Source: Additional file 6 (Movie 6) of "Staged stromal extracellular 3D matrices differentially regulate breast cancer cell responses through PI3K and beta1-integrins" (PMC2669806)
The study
The authors grow human breast epithelial cell lines in three-dimensional matrices made by fibroblasts, from which the fibroblasts have been removed, and test how matrix type and two inhibitors affect cell shape and movement.

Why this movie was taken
It is one of the example movies for the inhibitor tests on MDA-MB-231, an invasive breast cancer line. The four panels are separate transmitted-light movies, with no fluorescent marker. Top: tumor-associated matrix (3D-TA), made by fibroblasts from mouse squamous cell carcinomas. Bottom: control matrix (3D-Ctrl), made by NIH-3T3 fibroblasts. Left: 50 nM Wortmannin (wt50), a PI3K inhibitor. Right: 50 nM Wortmannin plus 50 µg/ml mAb13, an antibody that blocks beta1-integrin function. Cells were cultured overnight with the inhibitors before filming. There is no untreated panel. The paper states images every 10 min for 6 h; the file has 28 frames and no printed clock, so the exact time per frame is unsure. Scale bar 120 µm.

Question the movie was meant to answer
How do the shape and movement of the cells compare between the two matrices, and between Wortmannin alone and Wortmannin with mAb13?

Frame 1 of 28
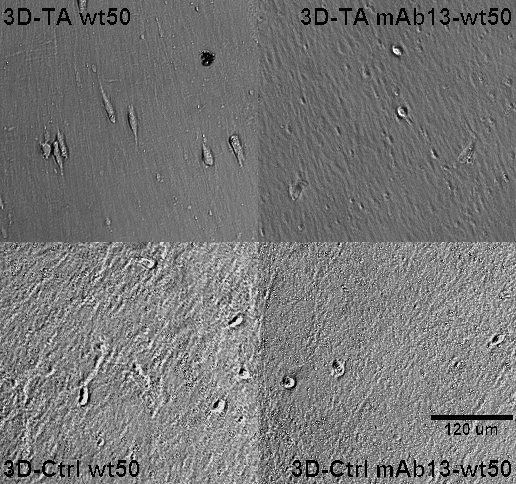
MDA-MB-231 breast cancer cells are gripping a cell-free, fibre-rich matrix left behind by fibroblasts. In other work, such cells bind fibronectin and collagen through integrins, many of them containing beta1. These adhesions anchor actin and transmit myosin-driven pull, while PI3K makes the lipid signals that support Rac activity and protrusion at the front. Aligned fibres can guide this machinery along one axis. The experiment asks how cells move with PI3K inhibited, and what is lost when beta1 is blocked too, on each matrix.

After overnight treatment, the populations already differ. On tumor-associated matrix with Wortmannin alone, most cells are slender spindles, some about 60 µm long with tapering tails, lying nearly parallel to the fine matrix striations, so they can still polarize and read fibre direction. With mAb13 added, two of the four clear cells are rounded, one of them beside a short stalk, and the other two are broad and irregular, which suggests weakened beta1 anchorage. On control matrix, Wortmannin-treated cells are mostly short and oval, though one appears to extend a long process; with mAb13 the few cells are compact. The coarser control background hides thin protrusions, cells are few, and without an untreated panel Wortmannin's own effect cannot be judged. Movement cannot yet be read from one frame.

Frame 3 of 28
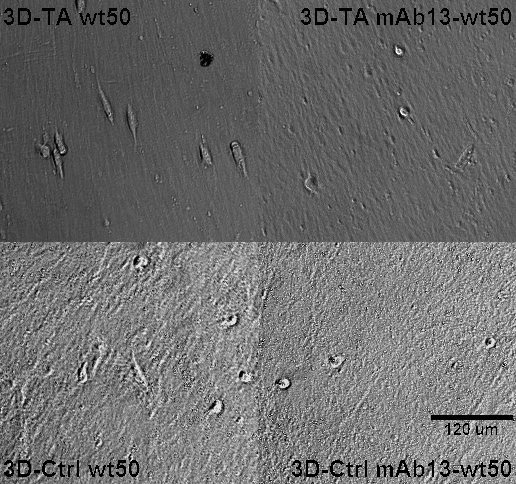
Wortmannin-treated cells still translocate, so 50 nM does not abolish motility. The largest shift is on control matrix, where the cell beside the long strand moves its body about 30 µm along it in two steps. The strand stays separate as the body draws level, so my "process" may instead be a matrix fibre or a neighbouring cell. A second, spindle-shaped cell nearby is now clearer, so control-matrix cells are not uniformly oval.

On tumor-associated matrix the spindles mostly hold position and orientation. One slides roughly 10 µm along the striations toward its tapered end, which suggests fibre-guided traction.

With mAb13, an irregular cell on tumor-associated matrix contracts into a crescent while its body shifts nearly 20 µm across the fibres, mostly in the first step. Weak anchorage with partial retraction would explain this, though residual adhesion or other integrins could contribute. The stalked cell stays put. On control matrix, one oval mAb13-treated cell rounds up and the others shift only slightly. This is too short to rank speeds.

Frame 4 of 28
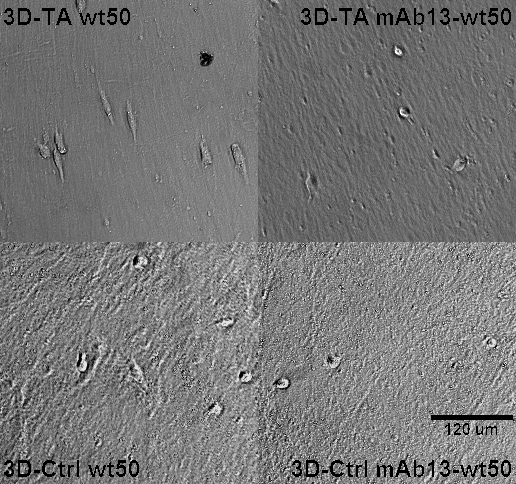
Blocking beta1 on top of Wortmannin leaves the cells on tumor-associated matrix able to change shape, but apparently less able to hold a spread form. The broad, irregular cell contracts into a compact body with short spikes, while the former crescent stretches into a thin spindle with a tail. That recovery argues against simple detachment: actomyosin contraction is probably alternating with new protrusion on residual or other integrins.

With Wortmannin alone on the same matrix, spindles keep their axis. One advances about 7 µm away from its tapered tail, another in the cluster extends a similar distance the opposite way, and a rounded neighbour flattens. The fibres therefore seem to set an axis, not a shared direction.

On control matrix, the Wortmannin-treated cell beside the strand shifts roughly 15 µm along it, another oval cell flattens and elongates, and the spindle shortens and broadens. The mAb13-treated cells there stay compact and barely move.

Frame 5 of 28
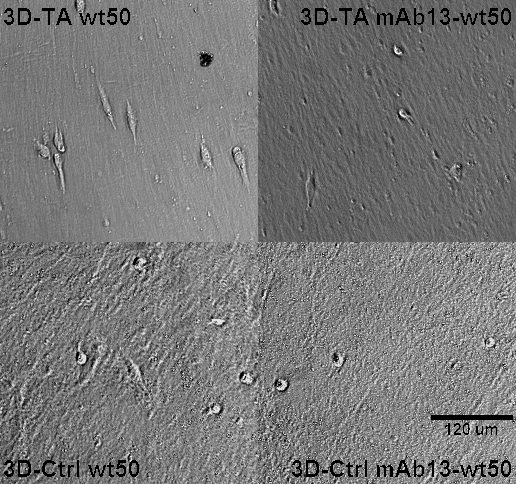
Wortmannin-treated cells on tumor-associated matrix advance by extending a thin process along the fibres and drawing the rear up behind it. The lower cluster spindle pushes its narrow end forward about 16 µm while its blunt end retracts roughly half as far, parting from its neighbour. Another spindle lengthens by about 8 µm with its rear anchored, as if protrusion precedes retraction. The blunt-ended cell furthest from the cluster now shifts several micrometres toward its tapered end, so a taper need not be a trailing tail, as I assumed earlier.

With mAb13 on this matrix, the new spindle lengthens and fills out along the fibres, and the compact cell sends out several short processes. Polarization therefore survives in at least one cell, probably through residual beta1 or other integrins.

On control matrix, one flattened Wortmannin-treated cell shifts about 14 µm, while the cell beside the strand rounds behind a thin process. One mAb13-treated cell elongates and moves slightly; the others stay compact.

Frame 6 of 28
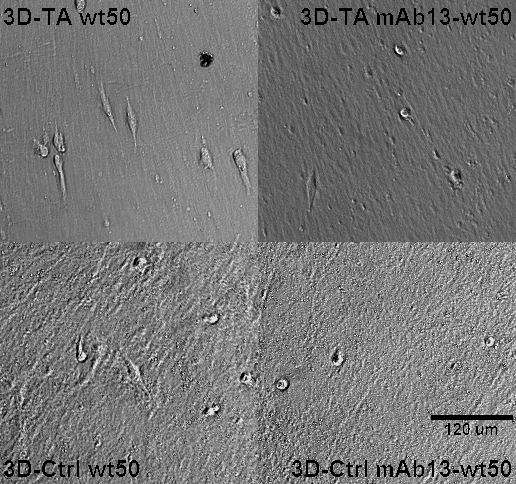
Wortmannin-treated cells on tumor-associated matrix keep protruding along the fibre axis while their rears mostly hold. The lower cluster spindle pushes its narrow end about 10 µm further, but its blunt end follows only 2-3 µm, so protrusion and retraction are uncoupled over this interval. A central spindle lengthens at both ends, more at one, as if opposite adhesions resist actomyosin shortening. The stubbier cell toward the panel edge shortens slightly without widening, and small spikes stay at its lower margin, so its grip there seems to be remodelled while its polarity is kept.

With mAb13 on this matrix, the multi-process cell contracts again and shifts about 11 µm, while the stalked cell and its rounded neighbour neither move nor change shape. The spindle still lengthens by about 6 µm. This supports unstable spreading in some cells, with enough residual adhesion for polarity in others.

On control matrix, the Wortmannin-treated cell behind the thin process elongates into it, probably by traction or squeezing forward, while a flattened cell becomes less flat. The mAb13-treated cells stay compact, with only slight shifts.

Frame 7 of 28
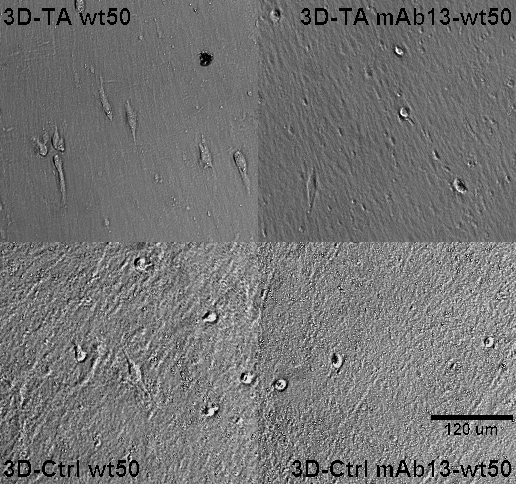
Wortmannin-treated cells on tumor-associated matrix now show the retraction that was lagging, though not always at the expected end. One central spindle withdraws its lower taper by about 17 µm while its upper process reaches a few micrometres further, so the dominant end may be switching along the fibre axis. Its neighbour shortens by about 5 µm at each end, as if contraction briefly outpaces adhesion at both. The lower cluster spindle still extends its narrow end about 8 µm with its rear held. The stubbier cell toward the panel edge keeps its width and flares slightly at its lower end, so it stays polarized without choosing a direction.

With mAb13 on this matrix, the multi-process cell draws in its spikes and shifts roughly 14 µm as a compact oval, while the spindle stays stable. Blocked cells can therefore displace without holding a spread shape, probably on weak or beta1-independent contacts.

On control matrix, the Wortmannin-treated cell beside the strand retracts most of its process without its body following, so the extension I read as forward movement failed. The mAb13-treated cells remain compact and shift only slightly.

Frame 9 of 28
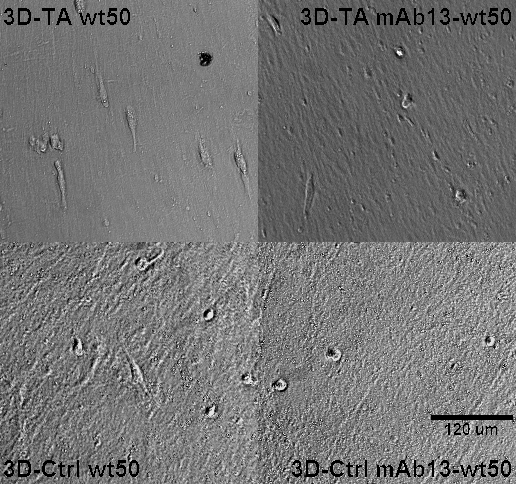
Wortmannin-treated cells on tumor-associated matrix now carry their bodies along the fibres in both directions. The central spindle that was switching ends draws its rear up about 18 µm toward the newly dominant process, supporting real repolarization. Its neighbour goes the opposite way, its thin process advancing about 14 µm as its rear retracts 8 µm. The lower cluster spindle's held rear also follows, by roughly 8 µm, as if old adhesions finally yield to contraction. The blunt-ended cell grows a second taper, becoming bipolar.

With mAb13 on this matrix, the stalked cell moves about 18 µm off its stalk, which stays behind; the stalk was probably a matrix fibre or shed tether, not a firm anchor as I implied. A rounded cell near the edge elongates along the fibres, so beta1 blockade has not locked cells round.

On control matrix, one Wortmannin-treated cell extends a thick process, and the strand-side cell's body shifts about 10 µm. One mAb13-treated oval rounds and shifts similarly.

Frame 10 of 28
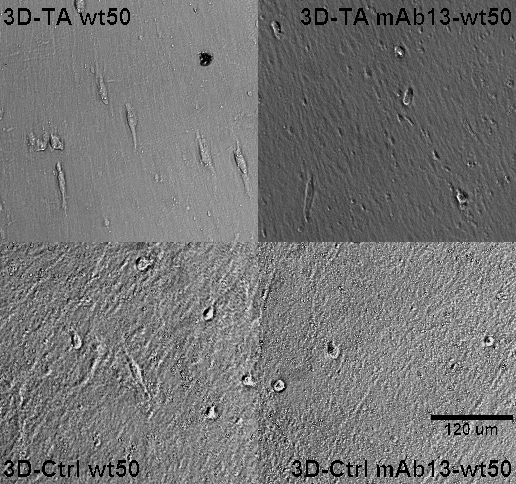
Wortmannin-treated cells on tumor-associated matrix continue to protrude along the fibres, but ends extend and retract out of step. The lower cluster spindle pushes its narrow end about 10 µm ahead while its rear follows 3-4 µm. The broader cell nearer the edge draws out both ends, including a new thin lower tip, so it is polarizing without committing to a direction. The central spindle that had been advancing stalls: its thin process pulls back about 3 µm and its blunt rear narrows and extends slightly, perhaps the start of another reversal.

With mAb13 on this matrix, the cell beyond the abandoned stalk becomes a smooth oval along the fibres and moves about 7 µm further away, while the recently elongated edge cell shortens and shifts about 9 µm. Displacement thus persists without stable spreading.

On control matrix, the Wortmannin-treated cell's thick process collapses fully within one frame, suggesting poor anchorage. The strand-side cell creeps about 7 µm; one mAb13-treated cell sends out a short bulge, while the others barely change.

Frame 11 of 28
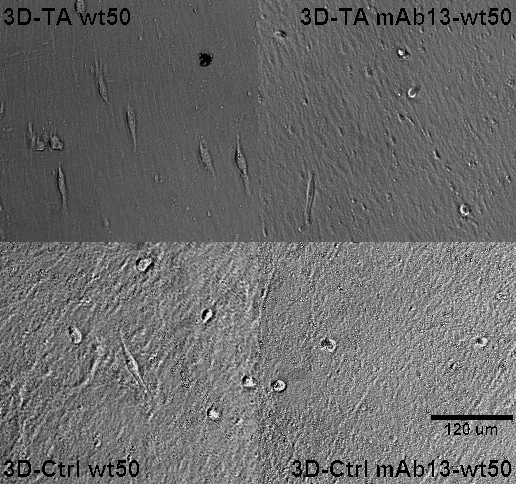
Blocking beta1 on top of Wortmannin does not stop these cells moving on either matrix, but most do so as compact bodies. On control matrix, two mAb13-treated cells shift roughly 10 µm, one turning two-lobed, so the near-stillness I noted earlier is not constant; the third holds. On tumor-associated matrix, one irregular cell rounds up while shifting about 17 µm, the oval beyond the stalk rounds and shifts about 9 µm, and the edge cell contracts again. Release of weak contacts with cortical contraction would fit. The spindle there lengthens slightly, still the exception.

With Wortmannin alone on tumor-associated matrix, blunt ends sharpen into points on three spindles. The lower cluster spindle's previously leading tip also pulls back about 6 µm and fans out, perhaps an early reversal. A cluster cell extends about 11 µm along the fibres.

The Wortmannin-treated spindle on control matrix moves its body about 10 µm along its own axis, its front outpacing its rear, so elongated migration is possible there too.

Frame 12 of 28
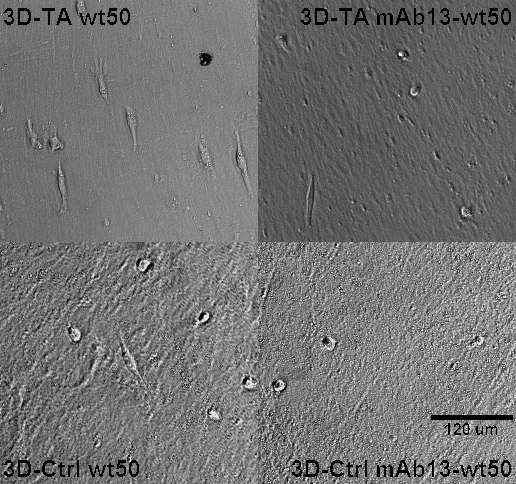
Wortmannin-treated spindles on tumor-associated matrix mostly remodel their ends this interval, with little net travel. The cell nearest the panel edge extends one tip about 7 µm along the fibres while the opposite tip holds. The central spindle draws in its sharpened rear by about 6 µm as its thin process stays put, so the reversal I suggested has not developed. The broad cell shortens from both ends with a ragged margin, consistent with adhesions yielding at each end. The lower cluster spindle's fanned tip splits and retracts about 3 µm, weakly supporting a turn.

With mAb13 there, the edge cell stretches again along the fibres with a short tail, and a rounded cell re-flattens into an angular shape, shifting about 5 µm. Rounding is thus reversible, so residual adhesion probably persists.

On control matrix, one Wortmannin-treated oval elongates and shifts about 7 µm. The two-lobed mAb13-treated cell becomes compact again, another elongates slightly, and the third remains still.

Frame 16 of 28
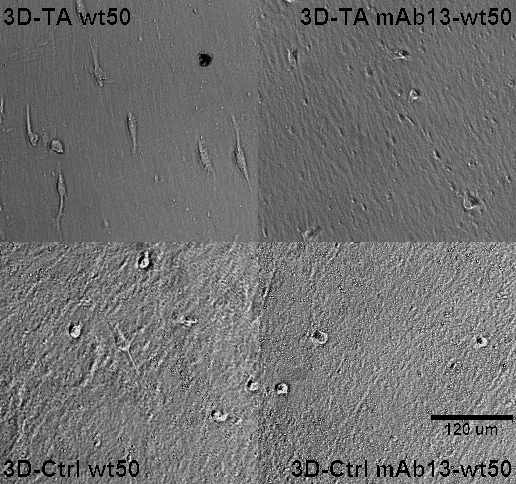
Beta1-blocked cells on tumor-associated matrix can polarize but do not necessarily stay anchored. The long mAb13-treated spindle, previously the stable exception, collapses within one frame interval, its body ending about 40 µm away near its lower end. Contraction probably overcame weak adhesions at the other end, causing recoil. It then spreads irregularly, arguing against lasting detachment or mitotic rounding. The edge cell travels roughly 25 µm, and two compact cells re-spread into angular shapes.

With Wortmannin alone there, the lower cluster spindle's split tip resumes its advance, lengthening by about 30 µm while the body barely follows; the reversal I suggested did not occur. A central spindle extends its thin process as its rear retracts about 25 µm, coordinated migration along the fibres, while one cluster cell rounds up.

On control matrix, the Wortmannin-treated spindle becomes forked and its body shifts about 25 µm, though one apparent arm lies over a matrix strand already visible there; an oval neighbour moves similarly and flattens. One mAb13-treated cell extends a thin process roughly 25 µm long and withdraws it again, so beta1-blocked cells there can protrude but do not hold the protrusion. Another shifts about 15 µm, and the third stays round.

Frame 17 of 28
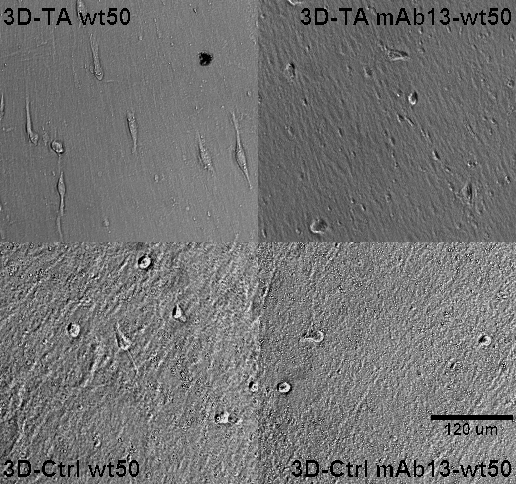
Contraction outweighs protrusion in several cells this interval. On tumor-associated matrix with Wortmannin alone, a central spindle draws its ragged, branched rear into a smooth blunt end about 9 µm further up, while its opposite process reaches on, so retraction and protrusion stay coupled along the fibres. The left cluster cell extends its thin process about 10 µm with its body held. A thread now bridges the rounded cluster cell and the spindle below; either could have made it, and adhesion between them is unproven.

With mAb13 there, the collapsed former spindle draws up into a broad, compact body and shifts about 16 µm, while the angular lower right-hand cell narrows into an upright form as it moves about 18 µm. The edge cell also shifts about 16 µm, the central one becomes oval with less travel, and another flattens with a tail. Shape keeps cycling, probably on short-lived contacts.

On control matrix, the branched Wortmannin-treated cell withdraws side processes but keeps a thin tail; its flattened neighbour shortens into a teardrop, shifting about 17 µm. One mAb13-treated cell extends a process about 15 µm long, so blockade there does not abolish protrusion.

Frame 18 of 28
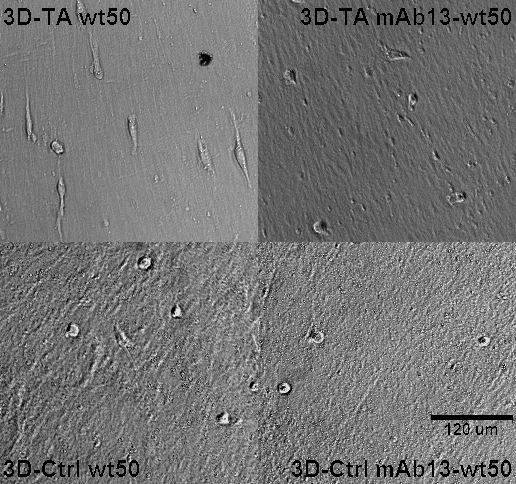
Beta1-blocked cells keep failing to hold an extended shape, while Wortmannin-only spindles on tumor-associated matrix make small adjustments along the fibres. With mAb13 there, the lower right-hand cell contracts from its narrow form into a low oval and shifts about 16 µm, largely across the fibres. Its narrowing last interval therefore did not establish stable polarity, probably because weak contacts gave way. The former spindle stays compact and nearly still. The edge cell turns angular again while shifting about 13 µm, and the one already tailed and flattened barely changes, so some anchorage remains.

With Wortmannin alone, the left cluster cell reaches about 10 µm further along the fibres. Its body now narrows upward, leaving a small knob at the rear, consistent with forward pull against a lingering attachment. The lower cluster spindle draws in its upper taper by about 8 µm, yet the thread to its rounded neighbour persists.

On control matrix, the branched Wortmannin-treated cell flattens with little travel, and its teardrop neighbour becomes compact. The mAb13-treated cell withdraws its side process and forms a shorter one at a new angle, suggesting protrusion without lasting anchorage.

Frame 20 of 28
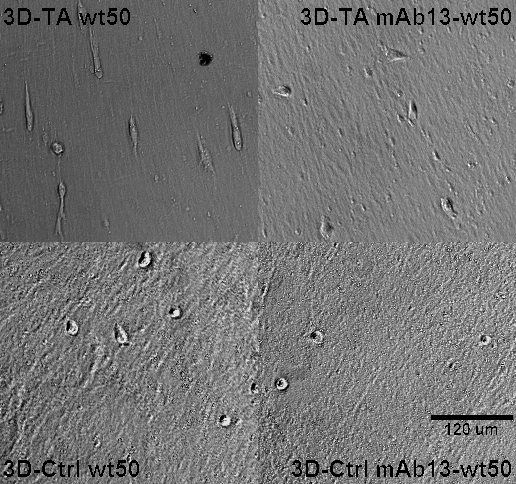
Wortmannin-treated spindles on tumor-associated matrix now complete rear release. The cell nearest the panel edge withdraws its long tail by roughly 55 µm, mostly in the second step, leaving a smooth blunt end. Its body moves about 25 µm along the fibres, but its leading tip gains only about 8 µm. That abrupt, uneven recoil suggests actomyosin tension overcoming the last rear adhesions. The left cluster cell also loses its rear knob and draws up by about 12 µm, supporting the lingering attachment I proposed.

With mAb13 there, three cells lengthen again, roughly along the fibre axis, one with a tail and a shift of about 18 µm. Another moves about 24 µm yet stays short, so the blocked cells still regain polarity, probably through residual beta1 or other integrins.

On control matrix, the branched Wortmannin-treated cell contracts into a teardrop, while another rounds up. The mAb13-treated cell withdraws its newer process too, supporting poor anchorage.

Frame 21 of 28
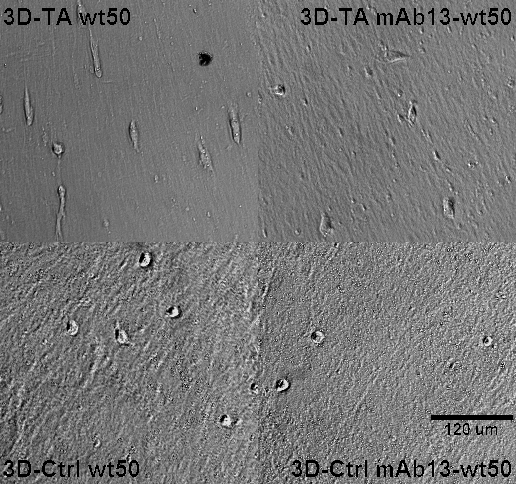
Contraction outpaces extension in most Wortmannin-treated cells on tumor-associated matrix, and it still acts along the fibre axis. The central spindle shortens by about 6 µm at each end, as if adhesions yield on both sides. The right-hand spindle draws its smooth blunt end up about 10 µm while its opposite taper stays put and broadens. The left cluster cell's rear follows by a similar distance without its tip gaining ground, so rear retraction here resembles catching up after earlier protrusion. The lower cluster spindle's upper end pulls about 6 µm away from its rounded neighbour, which now tapers to a point where the thread begins. This suggests the thread is continuous with that cell or under tension.

With mAb13 there, one cell flattens and lengthens across the fibres, another rounds, and a third becomes broad and angular, so shape cycling continues with weaker fibre guidance in at least one cell.

On control matrix, the Wortmannin-treated teardrop sends out short spikes; the mAb13-treated cells stay compact and nearly still.

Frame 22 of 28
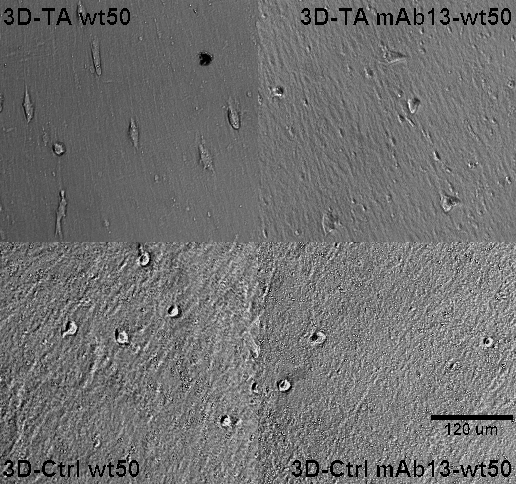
Rear release dominates again in the Wortmannin-treated cell nearest the panel edge on tumor-associated matrix. It draws its lower taper up by about 20 µm, leaving a rounded rear, while its faint, ragged front reaches a little further along the fibres. Actomyosin probably pulls the rear in as its adhesions yield. The lower cluster spindle shortens by about 5 µm at each end and grows side spikes. Its rounded neighbour loses the point it had formed at the thread, yet the thread faintly remains, so it may be a retraction fibre or matrix strand rather than part of that cell, as I had suggested.

With mAb13 there, two cells spread into broad, angular shapes, while the small central cell shortens into a teardrop. The blocked cells can still re-spread, but less clearly along the fibres.

On control matrix, two Wortmannin-treated cells extend short processes as the spiky teardrop withdraws its own. One mAb13-treated cell elongates and another shifts about 6 µm, so neither is fully immobile.

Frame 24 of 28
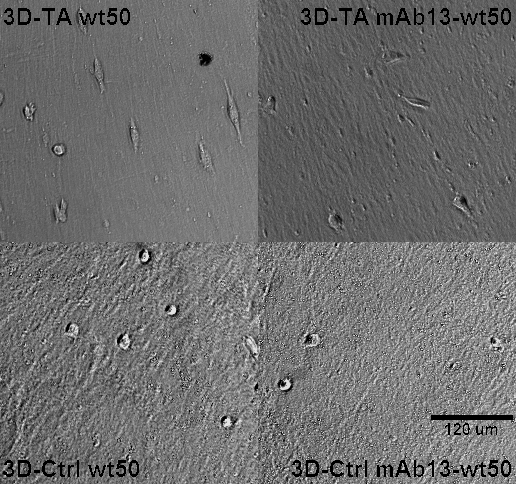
Wortmannin-treated spindles on tumor-associated matrix diverge sharply this interval. The cell nearest the panel edge, blunt after its rear release, extends both ends along the fibres and roughly doubles to nearly 100 µm, so that retraction was not lasting loss of polarity. The uppermost fully visible spindle travels about 27 µm down the fibres at a steady pace. Two cluster cells collapse instead: the lower spindle halves its length, mostly in the first step, and the left cell withdraws its long process more gradually. Long spindles here can therefore fail too, even with beta1 unblocked, probably when contraction overcomes end adhesions.

With mAb13 there, the small central teardrop stretches to nearly 50 µm obliquely across the fibres, supporting residual adhesion with weaker guidance. Two cells shift about 20 µm; a broad one becomes compact.

On control matrix, a Wortmannin-treated cell reaching in from the panel edge stretches to at least 65 µm, then shortens by about half in one frame. Long spindles can thus still form there, though part of this cell may lie out of view. The spiky teardrop rounds up. One mAb13-treated cell shifts about 13 µm with short protrusions.

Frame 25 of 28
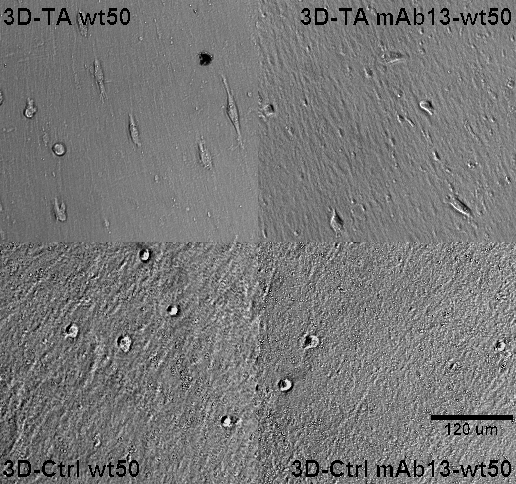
Beta1-blocked cells on tumor-associated matrix again fail to hold extension, yet others re-polarize at the same time. The central mAb13-treated cell, which had stretched obliquely across the fibres, collapses to about half its length within one frame. Its narrow end recoils roughly 30 µm while its broad end stays nearly in place, so the narrow end probably had the weaker contacts and gave way to contraction. Two broad cells lower down narrow into tapered spindles, one closely along the fibres, so residual or beta1-independent adhesion still supports polarity.

With Wortmannin alone, the uppermost full spindle pushes its lower tip about 13 µm ahead while its rear barely follows. The central spindle moves about 7 µm the opposite way, and the longest cell stays extended. The collapsed left cluster cell sends up a short process.

On control matrix, the shortened Wortmannin-treated cell beside the panel edge disappears, most likely by leaving the field. The teardrop that had rounded re-spreads, while one mAb13-treated cell shifts about 8 µm.

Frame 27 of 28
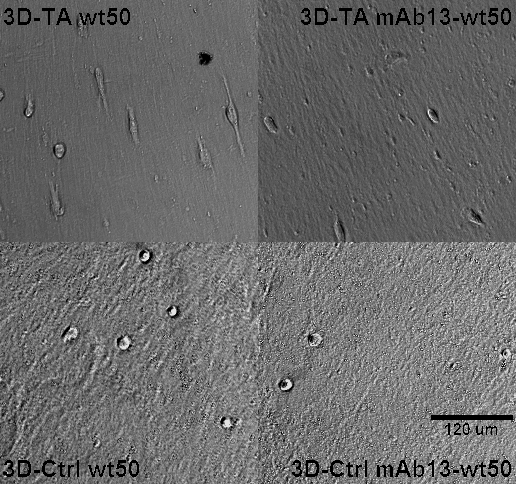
Beta1-blocked cells on tumor-associated matrix still move substantially, but one newly gained spindle fails almost at once. The lower right-hand mAb13-treated cell contracts to a compact body in one step, then re-spreads broadly, ending about 25 µm away; contraction probably broke weak end contacts before new ones formed. Its lower neighbour keeps its taper and slides about 13 µm along the fibres. The central cell and the one at the panel edge become smooth ovals along the fibres, shifting 17-20 µm, so fibre guidance is weakened but not lost.

With Wortmannin alone, the uppermost full spindle's rear now follows, by about 12 µm, as its tip continues ahead. The central spindle extends a similar distance the opposite way. The lower cluster spindle re-extends upward to about 50 µm, so its collapse was temporary, and the longest cell stays extended. The smoothly rounded cluster cell, nearly circular until now, lengthens into an oval along the fibres. Its smooth outline would fit a mitotic cell as well as the start of re-spreading.

On control matrix, Wortmannin-treated cells barely travel. One mAb13-treated cell loses its point and rounds, another shifts about 14 µm, and the third holds.

